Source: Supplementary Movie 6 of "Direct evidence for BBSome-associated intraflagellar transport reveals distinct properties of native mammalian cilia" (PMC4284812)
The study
The authors use adenovirus given into the nose of mouse pups to express fluorescently tagged proteins in olfactory sensory neurons. They then image the cilia of these neurons live in freshly dissected olfactory tissue, to study cilium organisation and intraflagellar transport (IFT, motor-driven transport along the ciliary microtubules).

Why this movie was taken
It belongs to the part on Arl proteins, small proteins attached to the ciliary membrane from one side. Two greyscale panels, apparently different fields: left, BBS3:GFP (BBS3 is also called Arl6); right, Arl13b:mCherry. In each, brightness reports the tagged protein in olfactory cilia. No mutant or drug treatment is described. Imaging is en face TIRF microscopy at about 35 °C. The methods give 200 ms exposures and 5-10 Hz capture for TIRF series in general; the interval and playback speed of this 200-frame file are not stated. There is a white scale bar in the left panel, length not given.

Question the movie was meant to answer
How are BBS3 and Arl13b distributed in living olfactory cilia, and does their signal change position over time, and if so how?

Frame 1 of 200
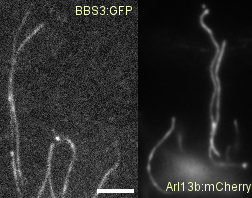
Olfactory sensory neurons detect odours with long, slender cilia that fan out from the knob at the end of each dendrite and lie along the epithelial surface, which is why TIRF can follow them lengthwise. Their membrane holds odorant receptors and the signalling machinery, while IFT motors carry cargo along the microtubules inside. From other work, BBS3/Arl6 in its GTP-bound form recruits the BBSome, a coat that links membrane proteins to IFT, and Arl13b is a lipid-anchored GTPase that helps organise ciliary membrane traffic. The experiment asks whether these proteins travel as discrete IFT-like particles or spread through the membrane.

At the start, both proteins already occupy long stretches of cilium. BBS3:GFP gives a faint, fairly continuous signal with a few brighter puncta, one near the bend of a looped cilium and one at the apparent end of another. Arl13b:mCherry outlines its cilia more strongly and evenly, including two that run side by side, with bright swellings at some ends. The blurred glow beneath them is probably an out-of-focus knob or cell body. Continuous labelling fits a membrane-associated pool, but one frame cannot separate mobile from stationary protein; puncta could be transport particles, tip accumulations, or overlapping or folded membrane.

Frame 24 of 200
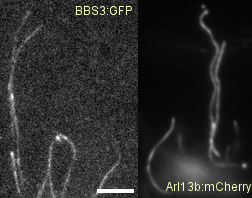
BBS3 is travelling in discrete packets on several cilia whose overall shape barely changes. On the looped cilium, a BBS3-rich stretch starts on one shoulder and shifts steadily to the bend, almost reaching the bright punctum by the current frame, while a second, fainter spot follows low on the same arm. On the long cilium, a compact spot advances beside the shorter neighbour, and two more leave the bright patch higher up. All head toward that cilium's two free ends, which are probably its tips. Such steady, one-way movement suggests BBS3 riding anterograde IFT trains, probably with the BBSome; free membrane diffusion would spread the signal instead. The dim gap on the loop's other arm fills too, so part of the bend may be settling into the TIRF layer.

The punctum stays put, which fits a local accumulation or folded membrane better than a travelling particle.

Arl13b also moves, though far less conspicuously. On the curved cilium beside the blurred glow, several enrichments only a few per cent above the pool slide away from the free end toward the glow. If the glow marks the knob, this is baseward, retrograde-type transport carrying a small part of a mostly even membrane pool.

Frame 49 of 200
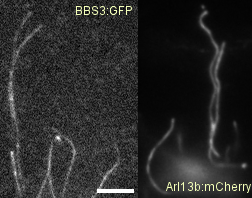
BBS3 keeps moving outward on several cilia. The BBS3-rich patch reaches the stationary punctum soon after the interval begins and is no longer distinct, while a short, faint process becomes clearer on the far side. The "looped cilium" is therefore probably two cilia: one ending at the punctum, the other running past it to a free tip. If so, the patch was moving tipward, as anterograde IFT cargo would. It may have continued into the faint end, but I cannot follow it across the bright spot, and a thin tip drifting within the TIRF layer could also come and go.

The bright patch on the long cilium loses its compactness because two BBS3 spots have left it and travel on one behind the other; a fainter third spot ahead of them reaches the fork and enters the shorter branch. Lower down, the spot beside the short neighbour draws level with its bright end, and another climbs the short cilium itself. Spots on the long cilium cover one scale-bar length in roughly 60-70 frames.

Arl13b enrichments continue along the curved cilium toward the glow, and a similar one sets off down one of the paired cilia from near its free end. The swelling near the uppermost tip fades faster than the shaft, so bleaching alone does not explain it.

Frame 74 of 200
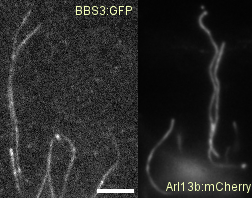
BBS3 packets now advance on at least four cilia at once. On the long cilium, the spot that drew level with the short neighbour's end moves on above it, the two spots that left the bright patch approach the fork, and the faint leading spot travels along the shorter branch. Late in the interval another compact patch appears low down, beside the short neighbour, and heads the same way. These spots follow one another along the cilium at much the same pace, as a succession of anterograde IFT trains would. On the cilium beside the scale bar, a BBS3-rich patch emerges only at the end, so it has no direction yet.

The stretch below the short cilium's bright end brightens unevenly because a BBS3 spot is climbing it and nears the end by the current frame; the end itself shifts slightly outward. This makes a tip accumulation fed by transport more likely. On the former loop's far arm, two fainter spots move toward the punctum at different speeds. The punctum persists, while the faint process beyond it fades, giving no evidence that the earlier patch travelled on.

Arl13b shows the opposite direction: enrichments slide toward the glow on the curved cilium and down one of the paired cilia, above an even pool. That is consistent with retrograde IFT if the glow marks the base.

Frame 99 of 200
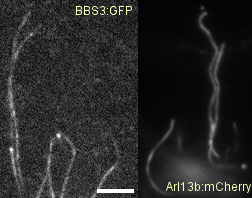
BBS3 keeps moving toward the cilia's free ends at a steady pace. On the long cilium, the spot above the short neighbour's bright end advances throughout the interval without a clear pause, and the compact patch that appeared lower down follows it. Higher up, the two spots that left the bright patch reach the fork in turn: the leading one passes onto the farther branch, while the other is just arriving. The faint spot ahead of them is well along the shorter branch. Constant speed and one direction fit anterograde IFT cargo better than diffusion. On the cilium beside the scale bar, a BBS3 spot travels up to the bend, also away from the cut-off lower end.

The spot climbing the short cilium reaches its bright end and stops there, which supports a tip where BBS3 accumulates, and another starts up behind it. A faint parallel line continues past this end; since the spot does not follow it, it is probably a separate, dimmer cilium. The former loop's punctum persists while BBS3 spots approach along its far arm.

Arl13b still carries faint moving enrichments: a new one travels from near the curved cilium's free end toward the glow, while the one on the paired cilia fades from view on its way down.

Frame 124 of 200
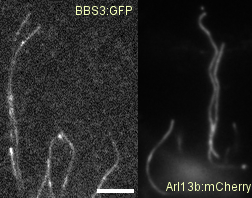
BBS3 now gives its clearest transport track. A compact BBS3-rich spot, already followed up the long cilium, passes the fork and moves steadily onto the shorter branch and toward its tip through the current frame. It keeps its form and direction without noticeable pausing, while the branch barely moves, so anterograde IFT, probably through the BBSome, fits better than diffusion or focus drift. The spot ahead of it has taken the farther branch and is advancing there too, supporting the idea that the "long cilium" is at least two cilia lying together. The earlier faint spot reaches the shorter branch's tip, and several more climb the shared lower stretch.

The signal below the short cilium's bright end rises and falls because another BBS3 spot passes up it and arrives. On the former loop's near arm a spot enters from below and halts where that arm meets a neighbouring cilium; on the far arm, brightness changes near the shoulder mix moving BBS3 with bending. On the cilium beside the scale bar, the spot passes the bend and continues faintly beyond, as a second follows below.

Arl13b remains mostly an even pool, but its enrichment on the curved cilium keeps moving toward the glow and another starts down the paired cilia.

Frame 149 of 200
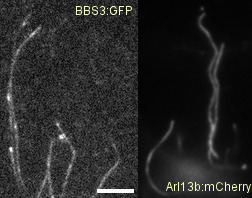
BBS3 continues its anterograde runs on both branches of the long cilium. The compact spot on the shorter branch advances steadily toward the tip, slightly elongated but not yet there. On the farther branch, the spot that entered earlier keeps pace and becomes more distinct as it nears the end. Behind them, a fainter spot follows onto the shorter branch and several more climb the shared stretch. Such regular succession strengthens the case for motor-driven IFT, probably through the BBSome. On the former loop's near arm, the halted spot sets off again early and runs toward the bend; on the cilium beside the scale bar, the second spot reaches the bend.

The former loop now resolves better into two cilia: the faint process beyond the punctum emerges, then becomes a straight segment with a BBS3-rich free end. The segment may have settled into the TIRF layer, so its brightening need not mean delivery. The punctum lies at or beside the contact, so overlap may add to its brightness; it gains a second lobe as a slow BBS3 spot arrives along the far arm.

The short cilium's bright end stays put. Arl13b enrichment keeps moving along the curved cilium toward the glow, and fainter ones move down the paired cilia, against a stable membrane pool.

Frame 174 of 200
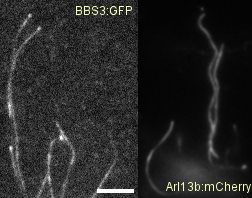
BBS3 completes two anterograde runs. The compact spot on the shorter branch reaches the tip about two-thirds of the way through the interval and stays there, dimming somewhat by the end. The spot on the farther branch arrives at its own tip a little later, with more BBS3 close behind, so that bright tip is delivered cargo, although better focus may help the branch stand out. In other cilia, IFT trains remodel at tips before returning; no BBS3 return track is visible here, so the dimming could be dispersal or bleaching.

On the shared stretch of the long cilium, a BBS3 spot advances tipward and broadens, with others ahead of and behind it.

At the former loop, the far arm runs continuously past the punctum to its own tip, while the near arm seems to end at the punctum. This favours a tip accumulation touching a neighbour over a true crossing. The near arm's spot halts below the bend, where the arm turns dim, and a new spot climbs toward it; the halt may be a stall or a cilium leaving the TIRF layer. The cilium beside the scale bar straightens and shifts, so its fading distal part says little about transport.

Arl13b enrichments again travel toward the glow on the curved cilium, two of them now in succession, while the pool stays even.

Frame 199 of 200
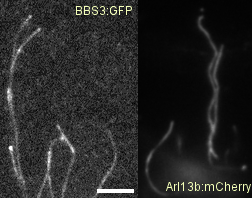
BBS3 is still being carried tipward on the long cilium. The broad BBS3-rich patch stays together and keeps advancing to the end of the interval, perhaps as several closely spaced IFT trains. The compact spot near the fork has come up the shared stretch from below and is just entering the shorter branch, so it is another anterograde run rather than a new local spot. This repeated one-way progress fits IFT cargo better than free diffusion.

The farther branch's bright tip weakens while a second BBS3 spot moves up behind it, giving the end its patchy look. At the former loop, the far arm brightens up to its sharpening shoulder because a broad BBS3 patch arrives there from below, although straightening may add to it. On the near arm, the climbing spot catches up with the one halted below the bend. The short cilium's end stays bright, consistent with local accumulation. The cilium beside the scale bar curves again and its distal part reappears, so its earlier fading was probably not BBS3 loss.

Arl13b shows a last enrichment nearing the glow along the curved cilium. Overall, BBS3 combines a continuous pool with prominent tipward particles, whereas Arl13b is dominated by its pool, with weak particles seen moving the other way.

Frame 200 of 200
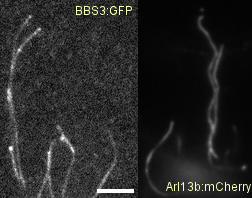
BBS3 and Arl13b do not visibly redistribute in this single-frame step, which is too short to resolve transport. The BBS3-rich patch on the long cilium, the spot near its fork and the short cilium's bright end all hold their places. This agrees with the speeds seen so far: a spot needs roughly 60-70 frames to cover one scale-bar length, so one frame moves it by far less than its own width.

At the former loop, the punctum looks compact and bright again while the far arm's distal end looks fainter. These changes are within frame-to-frame flicker and say nothing about BBS3 leaving or reaching the punctum. The cilium beside the scale bar also fades distally without a traceable movement of BBS3.

Arl13b keeps its profile, and its weak enrichments cannot be told from noise in one frame. The overall contrast stands: BBS3 probably travels tipward with IFT above a continuous pool, while Arl13b is mostly an even pool of which a small part moves toward the presumed base. Exchange within either pool cannot be measured here.

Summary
Olfactory cilia extend receptor-bearing membrane from the dendritic knob, and IFT motors carry cargo along their microtubules. In other work, GTP-bound BBS3 recruits the BBSome (PMC7018513), which links membrane proteins to IFT. Times are in frames because the interval is not stated.

BBS3 occupies a continuous pool along the cilia, with bright particles moving above it from the first frame to the last. On the long cilium, at least eight spots move toward the free ends, each covering one scale-bar length in roughly 60–70 frames. Two leave a bright patch by about frame 30 and part at the fork: one reaches the shorter branch's tip at about 165, the other the farther branch's tip at about 170. Another is followed from beside the short cilium at the start to the fork at 200. Similar tipward runs occur on the former loop's two arms, the short cilium and the cilium beside the scale bar.

Arl13b forms a much more even pool that dims gradually, probably from bleaching. Above it, enrichments of only about 3–7% move away from the free ends on the curved cilium and one of the paired cilia, toward the blurred glow that is probably the knob.

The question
Largely answered. Both proteins line the cilia, and part of each changes position as discrete particles. BBS3 movement is tipward on every labelled cilium that could be followed, and no BBS3 return track could be traced. Steady speed, one direction and regular succession support anterograde IFT, but no IFT marker is present. Organisms differ: BBS3 in Chlamydomonas cilia diffuses and shows no IFT (PMC7963478), so particle movement could not be assumed.

Arl13b particles are easily missed against their strong pool. They appear baseward, hence retrograde if the glow marks the base; that assignment is probable, not certain. In the study's companion two-colour movie, Arl13b particles coincide with BBS4 particles and run both ways, and in C. elegans larvae ARL-13 particles also move both ways (PMC3854969). The one-way bias here may reflect which trains stand out, the few cilia sampled, or differences between the panels in protein, fluorophore and noise. Exchange within either pool is not measured.

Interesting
First, the short cilium's bright end receives BBS3 spots at about frames 78 and 122 yet stays put, so it is probably a tip where trains unload. The former loop's punctum also receives BBS3, but overlap with a neighbour may add to it. Photobleaching these spots, with an IFT marker and a membrane dye, would test for turnover and overlap.

Second, BBS3 runs out conspicuously but is not seen returning, whereas Arl13b is seen mainly returning. BBS3 might come back in smaller or dimmer trains, or by diffusion; Arl13b might be loaded more heavily for return. Confidence is low. Two-colour imaging of BBS3 and Arl13b in the same cilium, with an IFT marker, would decide.

Third, the Arl13b swelling near the uppermost tip loses about 70% of its signal while the shaft loses about 43%, and a small spot beyond it remains separate. Bleaching alone does not explain this; membrane remodelling, shedding or a focus change could. Imaging a membrane marker in three dimensions, followed by electron microscopy, would help.

